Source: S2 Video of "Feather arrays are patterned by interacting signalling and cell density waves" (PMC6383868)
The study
The authors ask how the arrangement of feather primordia is set up in embryonic bird skin, using cultured skin explants, live imaging, signalling perturbations and comparisons between species.

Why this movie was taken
Skin in which every cell is GFP-labelled cannot separate epidermis from the mesenchyme beneath it. Somites from a tdTomato (TPZ) chicken embryo were therefore transplanted into one side of a CAG-GFP host. Somite derivatives in skin are entirely mesenchymal, so on the right side donor mesenchyme is red; host cells, including the overlying ectoderm, are green. Brighter signal is read as higher cell density. Dorsal skin was explanted at E6.5, four days after grafting, and cultured in standard medium. Top: green channel; middle: red; bottom: merged. Explant time-lapses were taken every 10 min; the caption gives 63 h in total. The printed clock (h:min:s) appears to restart every 24 h. Scale bar 500 µm.

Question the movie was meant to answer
How does the distribution of mesenchymal cells change over time in the cultured skin, and how does it compare with the green signal?

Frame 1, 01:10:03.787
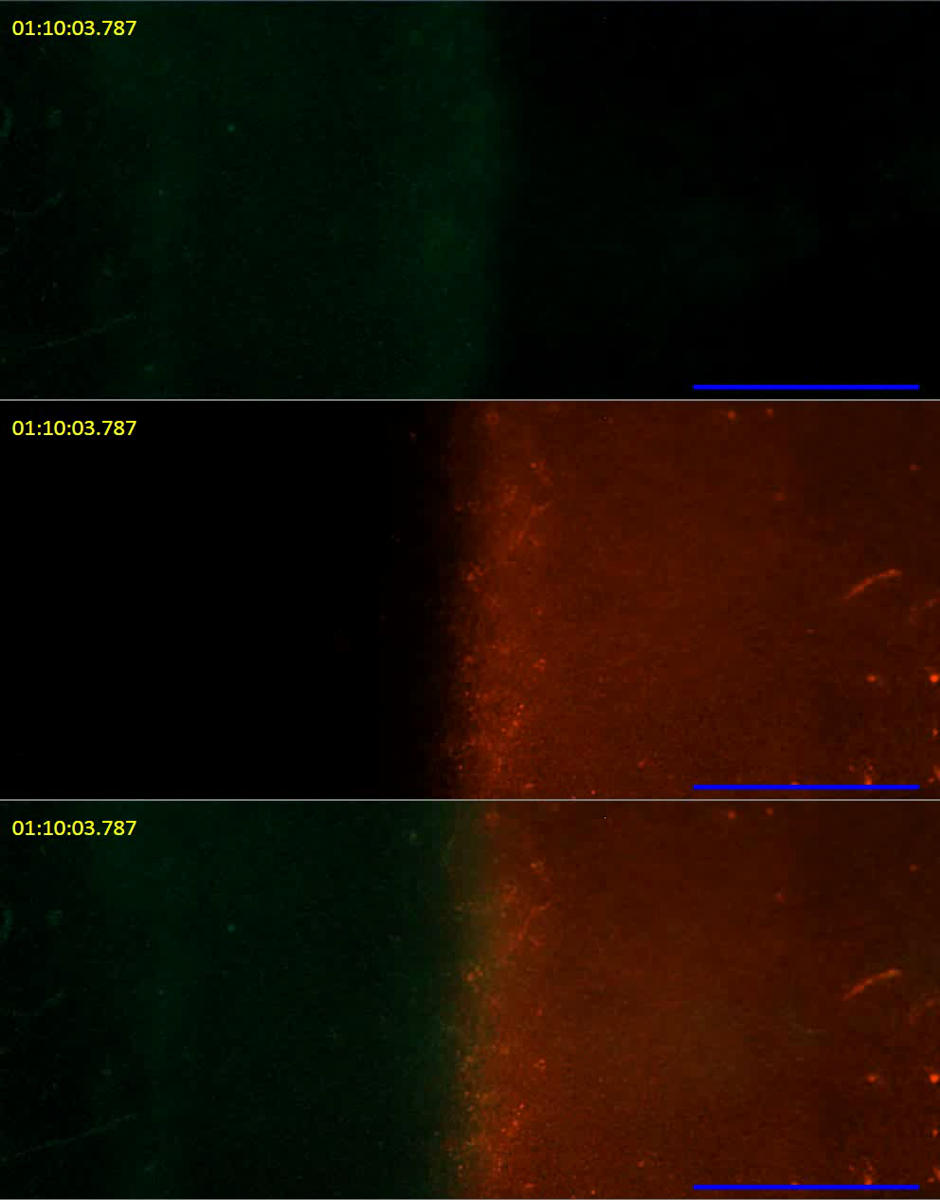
This is E6.5 chick dorsal skin, a thin epidermis over loose mesenchyme, and feather primordia form when the two layers interact. From other work, epidermal placodes pair with dermal condensations, with FGF and EDA signals promoting aggregation and BMP restraining it; chick rows typically appear in sequence outward from a starting stripe. The graft separates the layers on one side: tdTomato reports only somite-derived mesenchyme, while GFP there should come mainly from host epidermis. On the host side, GFP mixes both layers. The experiment can therefore ask whether mesenchymal cells gather on their own account, and whether a rise in GFP reflects mesenchymal or epidermal density.

About an hour into the recording, the mesenchyme is not yet divided into primordia. Donor cells form a continuous sheet without periodic spots, somewhat denser or brighter along its border with host tissue, probably near the dorsal midline. That border is fairly sharp, with only a narrow mixed zone, so the two mesenchymal populations have intermingled little in the four days since grafting. Host GFP is also faintly stronger beside the border and in a weak band further lateral. Over donor mesenchyme GFP is almost undetectable, suggesting that the epidermis contributes little signal at this display setting and that host-side GFP comes mostly from mesenchyme.

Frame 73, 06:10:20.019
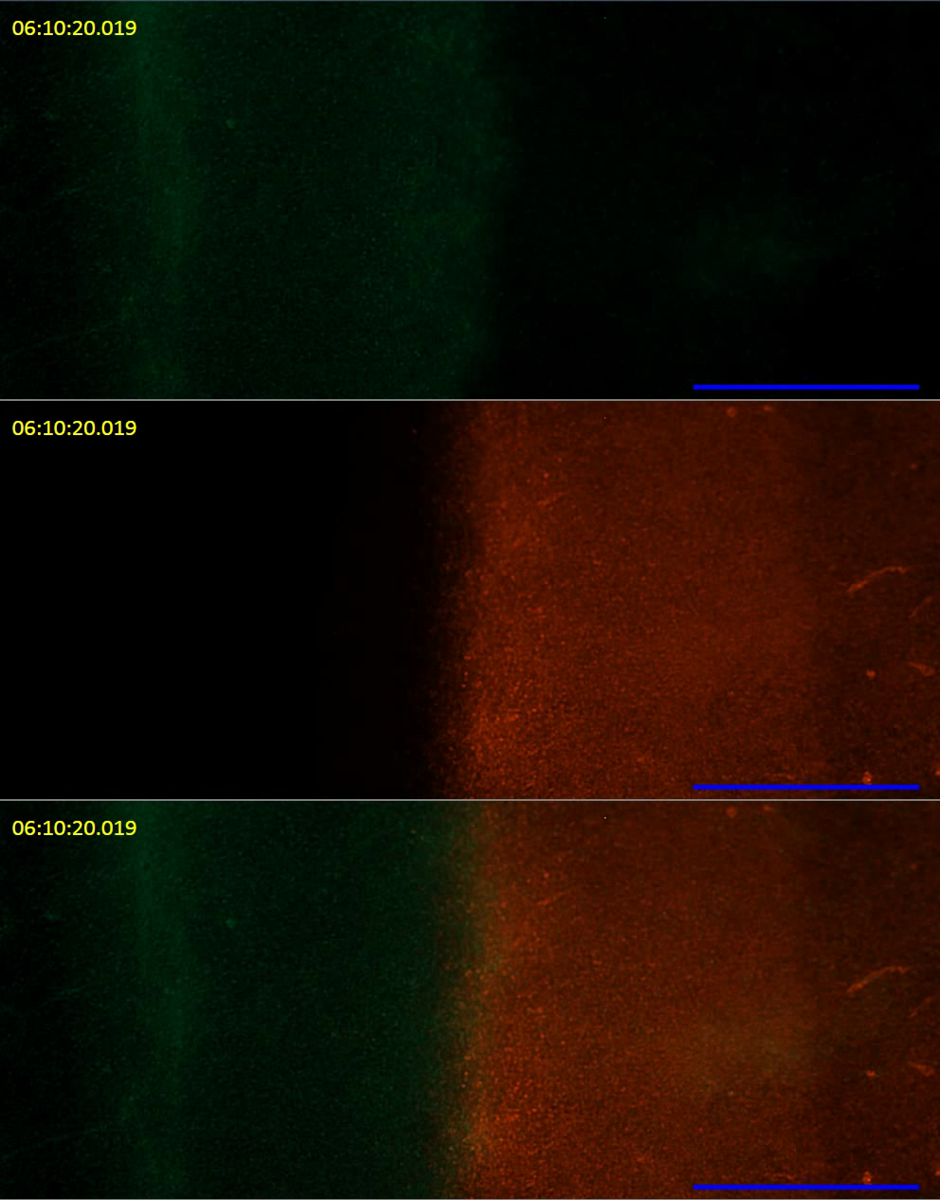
The host skin is concentrating cells into a lateral stripe before any primordia appear. The weak lateral GFP band has become a narrower, brighter longitudinal stripe, clearest from about clock 04:40, and now exceeds the GFP beside the graft border. It lies about 0.7 mm from that border, and at the mirrored distance the donor mesenchyme shows a clearer step from stronger medial to weaker lateral tdTomato. An ungrafted all-GFP explant from the same study also develops a pair of such stripes, about 0.6 mm either side of its midline, so the graft border probably is the midline and the stripe is not a graft artefact. Both sides may therefore read the same mediolateral cue, but the donor side has a broad edge rather than a matching stripe. Local gathering, proliferation or tissue contraction could each raise density; cells cannot be followed well enough to choose.

The donor sheet looks more granular, perhaps partly from focus, yet remains without periodic clusters. The graft border has hardly moved, which argues against large-scale mixing. A diffuse GFP patch over the lateral donor side has roughly doubled with at most weak tdTomato enrichment beneath it; it could be host epidermis or out-of-focus host tissue, and is too indistinct to call a placode.

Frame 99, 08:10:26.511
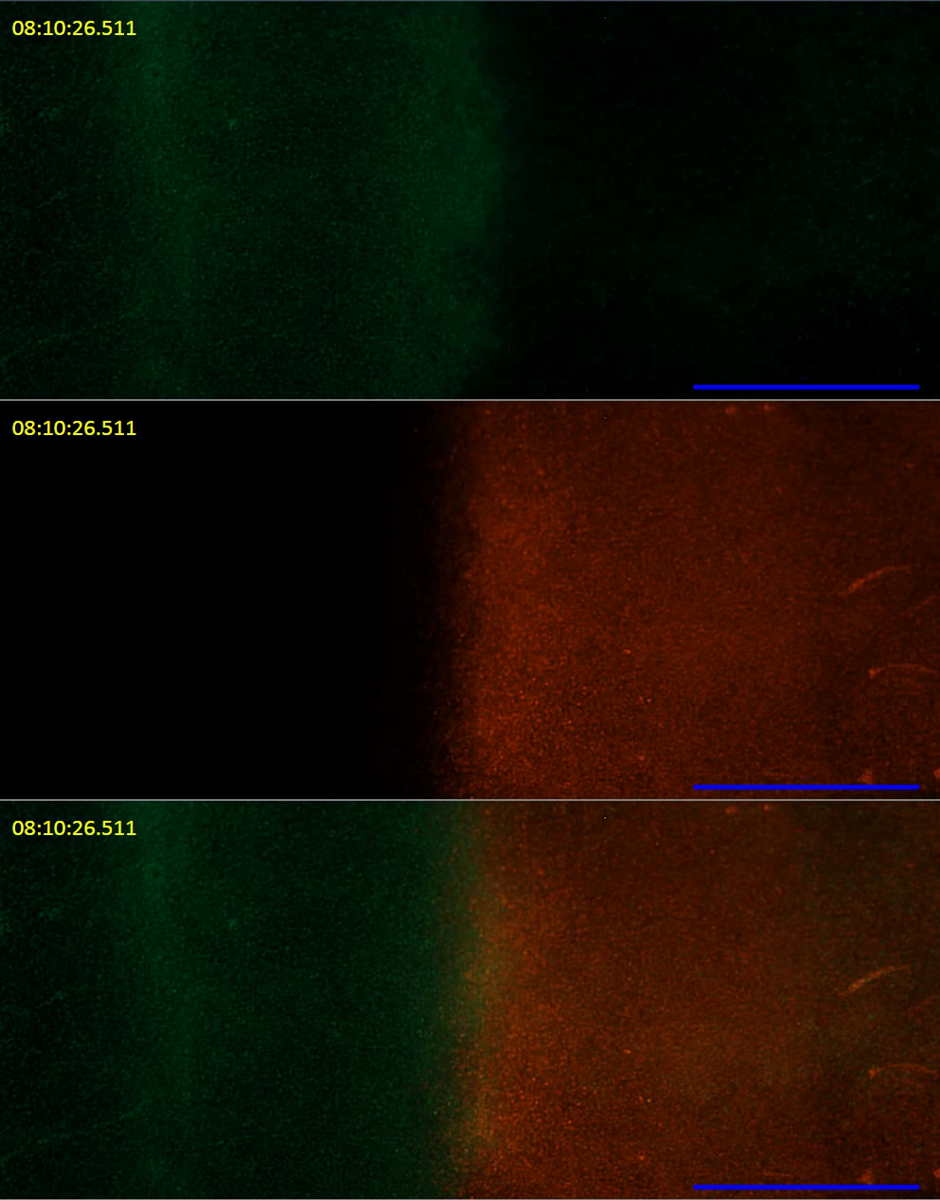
The skin stays in its pre-pattern state over these two hours, but GFP is rising in its lateral parts on both sides without a matching change in donor mesenchyme. On the host side the tissue lateral to the stripe roughly doubles in GFP while the stripe itself gains little, so the stripe holds its position but looks more diffuse. On the donor side GFP beyond the lateral tdTomato step climbs from near nothing to above the level over medial donor skin, yet tdTomato there stays flat. That rise cannot be donor mesenchyme gathering, nor bleed-through, because GFP is now highest where tdTomato is lowest. Host epidermis, other host cells or a change in focal plane could give it, and the same source probably contributes to the broader host stripe. GFP beside the graft border is now about as strong as the stripe.

Both reporters drop together from about 06:20 to 08:00, with one brief return, and recover by 08:10; such shared steps fit illumination or focus rather than cells dispersing and regathering. Donor mesenchyme remains a continuous sheet, strongest medially, with a slightly softer lateral step. The border has not shifted measurably. The diffuse GFP patch over the donor side has lost contrast mainly because GFP around it has risen, so its earlier strengthening is weak evidence of a local epidermal change.

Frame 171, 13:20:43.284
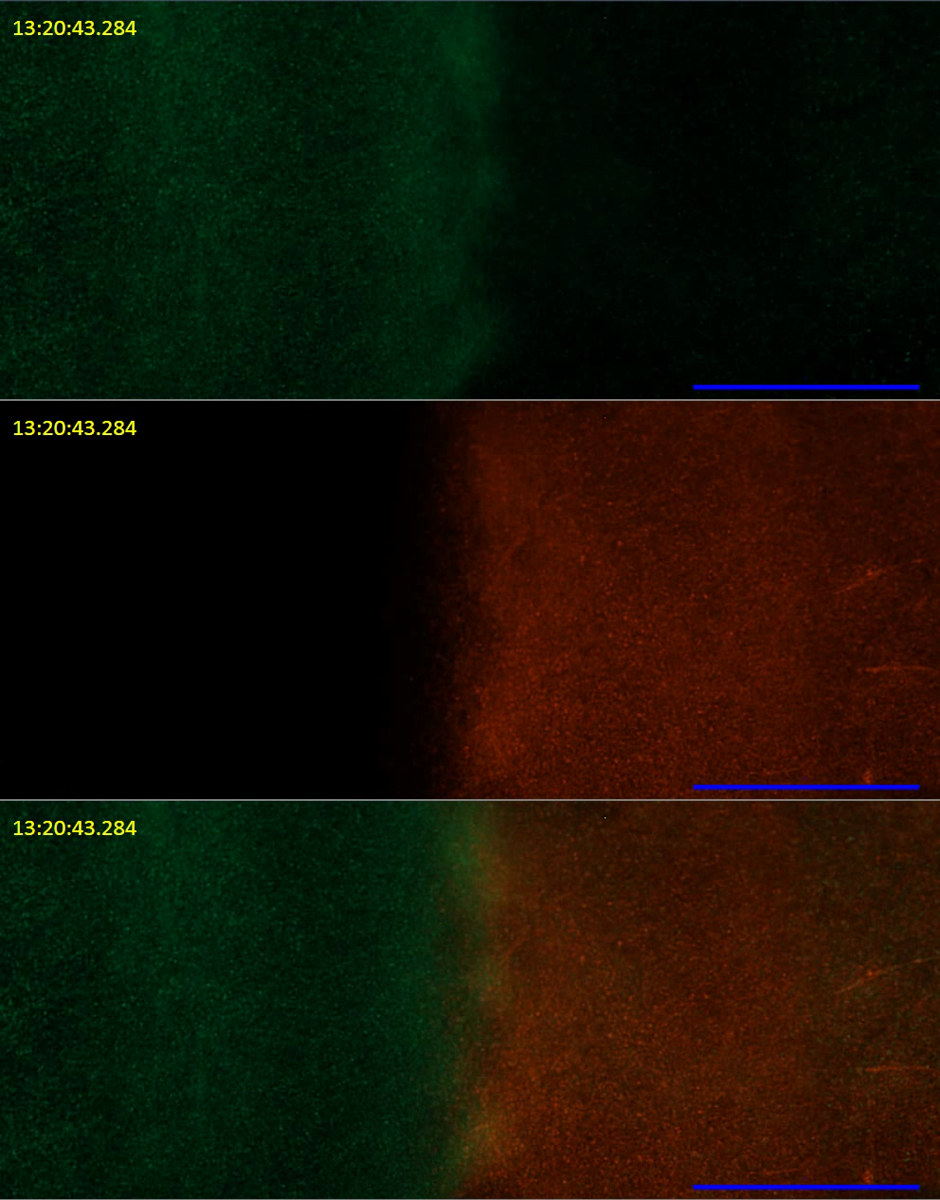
The skin is beginning to break its uniform state along the graft border, probably the midline. Host GFP there, an even band at 08:10, has become scalloped, with about three brighter patches roughly 0.3 mm apart. The patch nearest one end of the row leads, faintly from about 11:40, and the other two follow by 13:20; all stay in place, so flicker is unlikely to explain them. This would suit an incipient first row of primordia. In chick, feather buds begin at the dorsal midline (PMC6448946), where the dense dermis over the neural tube is the first to induce appendages (PMC3966816).

The patches probably reflect local gathering of host mesenchyme, but some reach slightly over the donor edge, so host epidermis may contribute. Beside them tdTomato starts to thin at the levels of the gaps and to show weak enrichment near the patches, so donor cells may be starting the same rearrangement, though it is too faint to be sure. The donor sheet otherwise remains continuous, its medial excess flattening while its lateral step persists.

The host's lateral stripe has lost contrast without segmenting, mainly because GFP lateral to it has caught up. Lateral donor skin shows raised GFP too, without a matching tdTomato rise, so this broadening need not be mesenchyme spreading.

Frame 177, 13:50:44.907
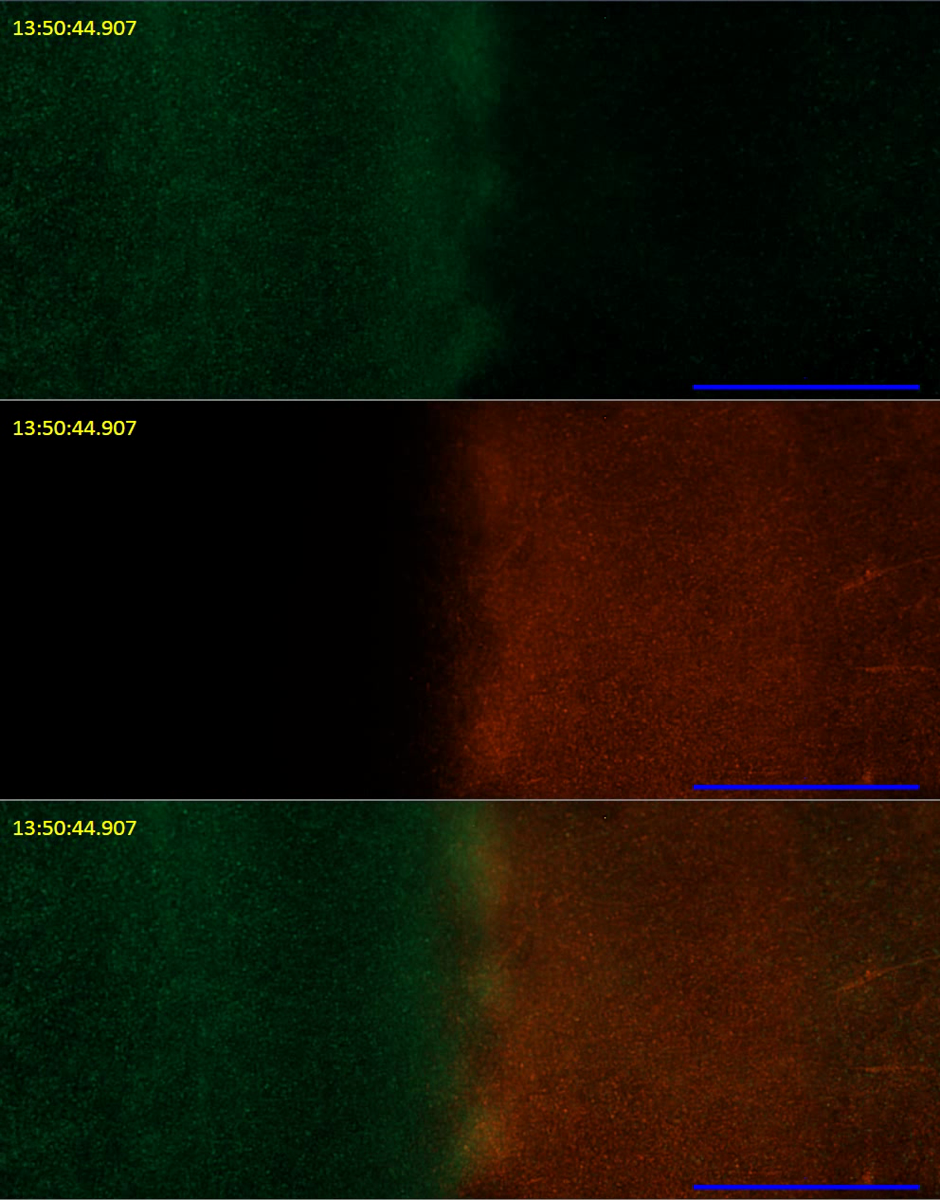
The skin is consolidating the periodic pattern along the graft border rather than adding to it. The same three host GFP patches hold their positions and about 0.3 mm spacing, with the end ones slightly better separated from the gaps. They stay recognisable even when both reporters dim together at 13:30 and recover by 13:50, a shared change that points to illumination or focus rather than to cells dispersing.

Donor tdTomato sharpens in step. Small gains appear at the levels of all three patches, strongest at one end of the row, while its edge thins in the neighbouring gaps. Host and donor mesenchyme therefore seem to be joining common aggregates across the border with no clear lag, as a shared local attractant would produce, although each change is still small. Half an hour is short for mesenchymal gathering, so slow change is expected. Away from the border, neither the host's lateral stripe nor the donor sheet has segmented.

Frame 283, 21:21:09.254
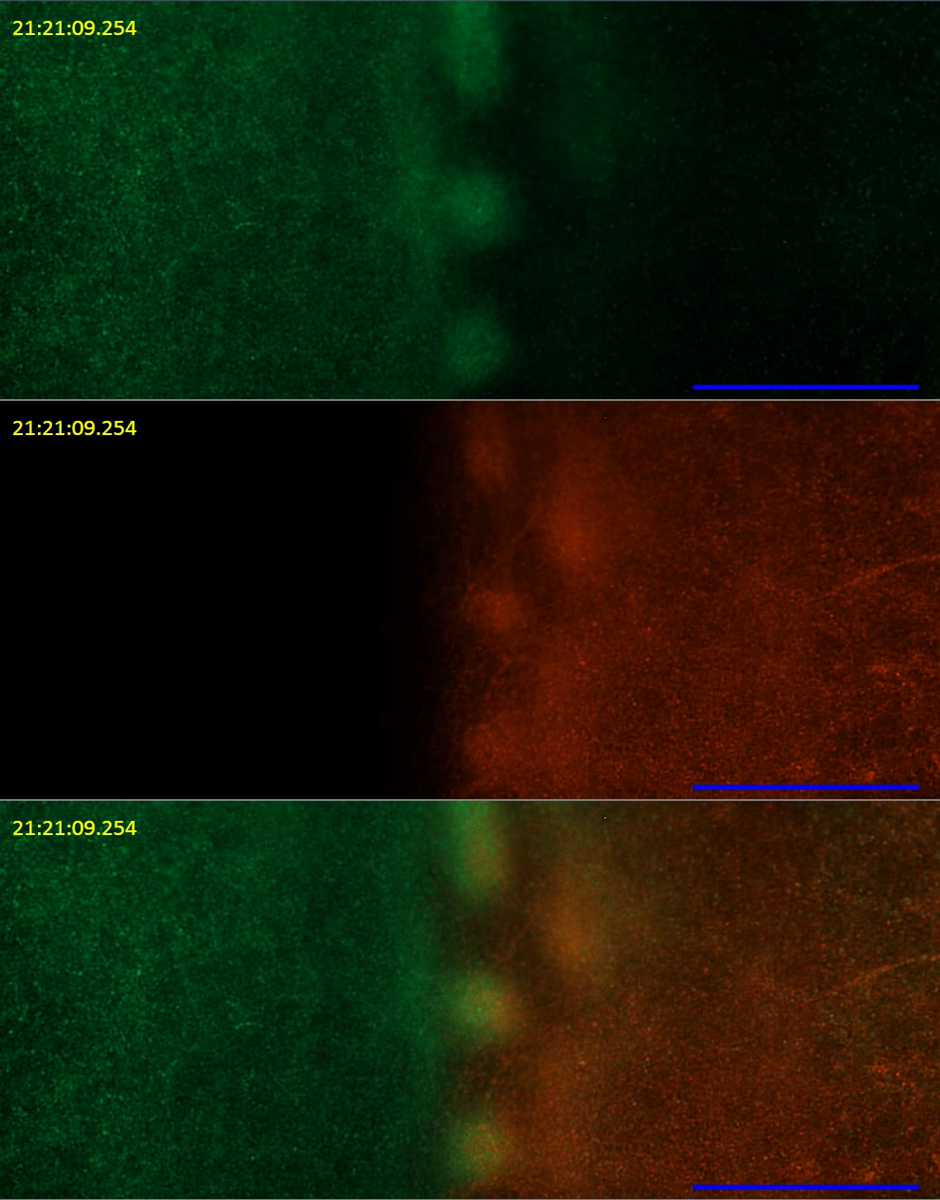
The skin has turned the border row into discrete primordia built by both mesenchymal populations, and a second, offset row is starting on the donor side. The three GFP patches round up in place, with clear gaps by about 17:20. tdTomato spots separate from the donor sheet at the same levels and at the same pace, recognisable by about 17:30 and distinct by 18:51, each centred toward its own side of the graft. Donor cells do join these aggregates, without a measurable delay behind the GFP. Both reporters fall in the gaps as they rise in the spots, with tdTomato there down by more than a third, so cells are probably drawn in from nearby; proliferation alone would not empty the gaps.

From about 17:30 to 18:51 a donor condensation also forms roughly 0.2 mm lateral to the border, level with a gap in the first row, as expected if established primordia bias where neighbours form. Faint GFP over it rises alongside and could be epidermal thickening or bleed-through. Host skin shows no matching second-row spot, only a faint continuous GFP ridge beside the border row, and lateral donor mesenchyme remains unsegmented.

Host GFP between primordia has more than doubled since 08:10 while mean donor tdTomato is flat. Overall GFP brightness therefore does not track mesenchymal density, and only local contrasts can be read that way.

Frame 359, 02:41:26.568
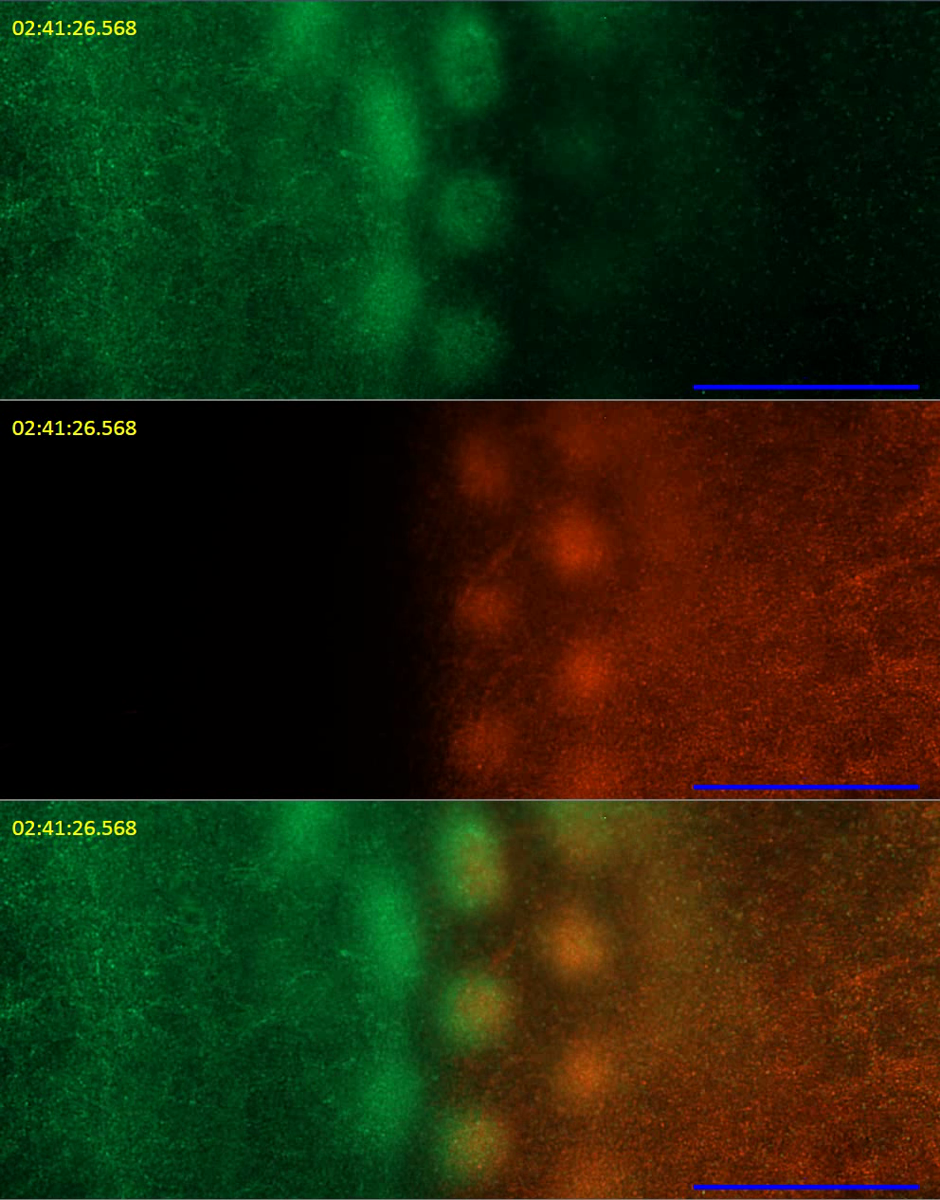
The skin is now adding rows outward from the border on both sides, each new primordium level with a gap in the row before. Over these five hours (the clock has passed 24 h), the first donor condensation tightens. The diffuse tdTomato zone beside it then rounds into a second, about 0.3 mm along the row and distinct from about 23:30, with a third emerging further along. Host cells follow: the continuous GFP ridge beside the border row strengthens and splits into two elongated patches by 02:41, so host skin was delayed rather than unable to form this row. A third host row is probably starting lateral to that, visible from about 00:51.

tdTomato thins between the spots, which supports mesenchymal cells gathering locally. A raised band that then breaks up would suit a spreading competence signal coupled to short-range aggregation, but neither signal is visible here. Faint GFP spots over the donor condensations match their positions and strengthen alongside them, consistent with epidermal placodes, though bleed-through remains possible. Lateral donor mesenchyme is still unsegmented.

